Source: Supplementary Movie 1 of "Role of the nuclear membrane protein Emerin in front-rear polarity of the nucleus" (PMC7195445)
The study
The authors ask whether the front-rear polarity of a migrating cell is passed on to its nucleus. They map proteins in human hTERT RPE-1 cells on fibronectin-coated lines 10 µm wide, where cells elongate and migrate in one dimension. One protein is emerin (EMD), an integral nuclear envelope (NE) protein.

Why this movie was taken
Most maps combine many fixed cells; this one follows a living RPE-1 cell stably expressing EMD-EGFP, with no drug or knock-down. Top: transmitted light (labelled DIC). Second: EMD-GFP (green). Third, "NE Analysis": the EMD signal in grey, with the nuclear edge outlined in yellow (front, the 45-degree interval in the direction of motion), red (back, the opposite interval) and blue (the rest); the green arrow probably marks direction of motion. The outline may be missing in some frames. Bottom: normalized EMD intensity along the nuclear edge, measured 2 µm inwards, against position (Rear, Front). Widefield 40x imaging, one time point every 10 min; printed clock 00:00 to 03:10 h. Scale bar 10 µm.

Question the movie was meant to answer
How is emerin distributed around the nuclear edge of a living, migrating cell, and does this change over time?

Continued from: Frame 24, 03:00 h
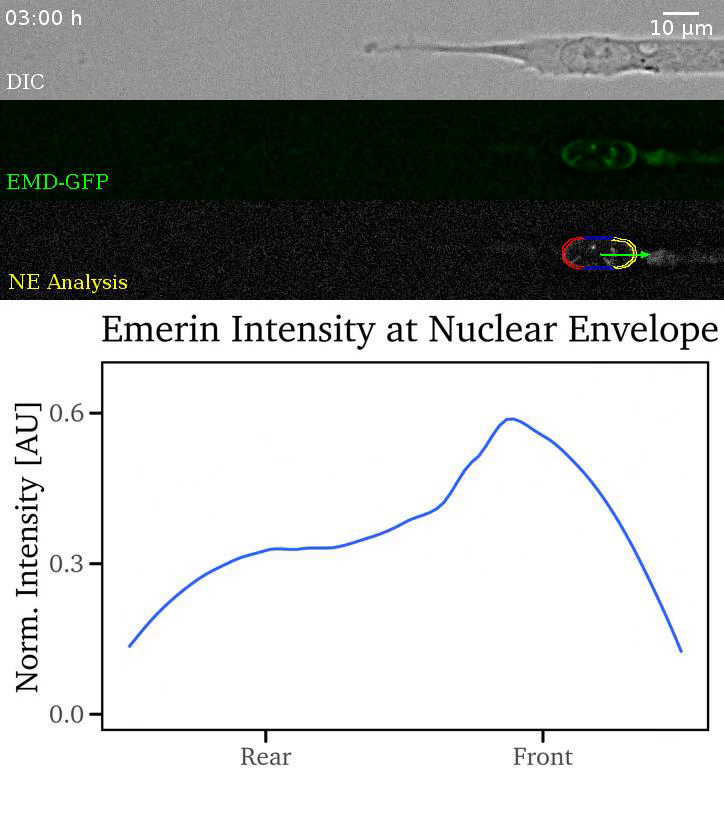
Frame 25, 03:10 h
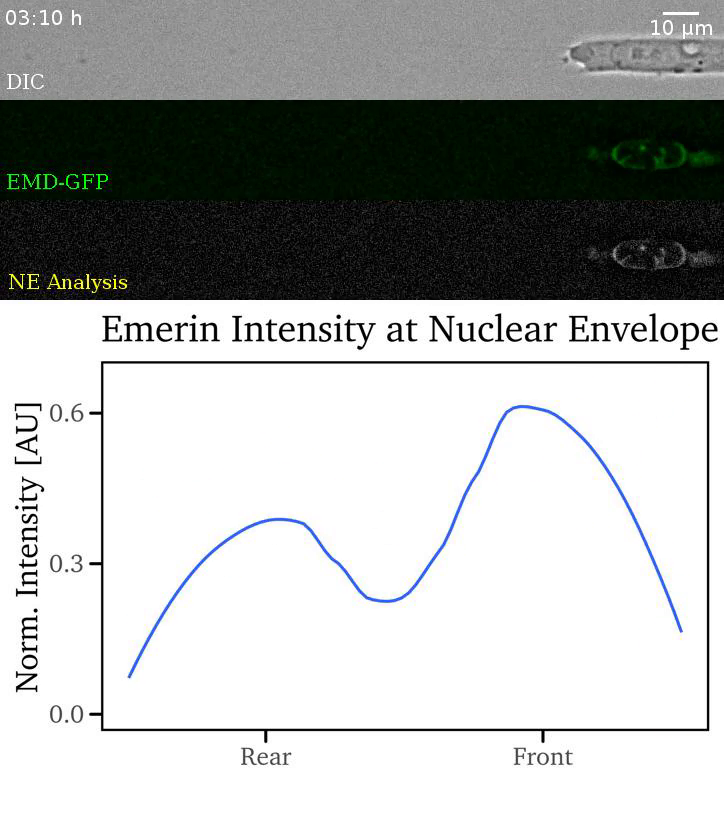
The cell releases its rear in the largest recoil of the movie: the tail end jumps about 54 µm, leaving a blunt, spiky end about 13 µm behind the nucleus, while the nucleus moves about 14 µm forward. The last tail adhesion has probably failed under actomyosin contraction. A faint emerin patch reappears behind the nucleus, probably ER swept forward with the recoiling cytoplasm. The nucleus keeps its length and fold pattern, so tail release need not shorten it, weakening my 01:40 explanation.

Emerin loses its front bias in this recoil: the rear rim brightens by about a third to match the front, which hardly changes, and both poles stay brighter than the flanks. The same equalization came with the 01:40 recoil and the fast step to 00:30, so rapid forward movement of the nucleus may raise rear emerin, perhaps by compressing rear envelope and ER against it; this is a guess. Here it occurs without nuclear shortening or tilt. No outline or arrow is drawn, as expected if direction is calculated from the next position, so the front-high profile printed here cannot come from this nucleus. Overall, this cell's emerin is usually richer at the nuclear front, with a bias that is lost briefly and regained, and whose cause remains unresolved.

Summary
On its narrow line, this RPE-1 cell repeatedly extends its front, carries its nucleus forward and drags a tail that adheres, stretches and lets go. The nucleus travelled about 137 µm in 190 min. It first advanced faster than the leading tip (to 00:40). Major rear releases followed at 00:50, 01:40 and 03:10, each probably adhesion failure with actomyosin recoil. The nucleus paused at 01:50 and around 02:20 while the cell spread both ways, so forward migration was interrupted but never reversed. Whether the nucleus was pushed or pulled cannot be told.

Emerin, known to be held at the inner nuclear membrane largely by lamin A (PMC7140434), was mostly richer at the nuclear front. Read from the rim itself, the front was about 1.5 to 2.5 times the rear at most times. The two poles became equal or nearly so at 00:30, 01:40, 02:10 and 03:10; after the first three the bias returned over 10-20 min. The rear never clearly exceeded the front.

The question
The movie answers partly. Emerin was enriched at both nuclear poles and usually more at the front, from 00:00-00:20, 00:50-01:30, 02:00 and 02:20-03:00. The bias persisted through steady transport and the 02:20 stall, so it does not need ongoing nuclear movement, but it disappeared in the two largest recoils. There is no steady trend. The printed profile should not be read against the image beside it: its shapes fit the nuclear rim four time points (40 min) earlier, including the odd 02:50 curve, which fits the off-axis sectors of 02:10. Its apparent losses at 01:10-01:20 and 02:30 are therefore not losses at those times. One processed widefield cell, without a control envelope protein, cannot show generality, cause, or whether emerin molecules moved.

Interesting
First, an emerin-positive band, probably ER, lies mainly ahead of the nucleus, with only small patches behind. The study's Movie 2 simulates emerin diffusing in an ER twice as long at the front, and the nuclear front then gains about 1.7 times the rear within 15 min. The band fits that idea, but ER signal and rim bias did not rise and fall together here. The band could also reflect overexpression or the tag; C-terminal GFP is known to alter emerin trafficking in other cells (PMC12393879). I am confident of the band, less of its identity. An ER marker, endogenously tagged emerin and FRAP would test this.

Second, rear emerin rose most in the intervals when the nucleus moved furthest (rank correlation about 0.73 over 19 intervals, and about 0.64 without the two largest recoils), while front emerin showed no such relation. Rapid movement might compress rear envelope, or emerin might redistribute within minutes, but nuclear height, tilt, folding or focus could mimic this. The pattern was found afterwards in one cell, so confidence is low to moderate. Faster confocal imaging with a second envelope marker would help, as would acute LINC disruption and laser cutting of the tail.

Third, phase-bright round bodies filled the front at the 00:50 and 01:40 releases, and larger ones lay further back at other times. They are probably macropinosomes from closing ruffles rather than blebs, though bulging under raised pressure cannot be excluded. Confidence is moderate. Imaging every few seconds with a fluid dye and membrane and myosin markers would settle it.

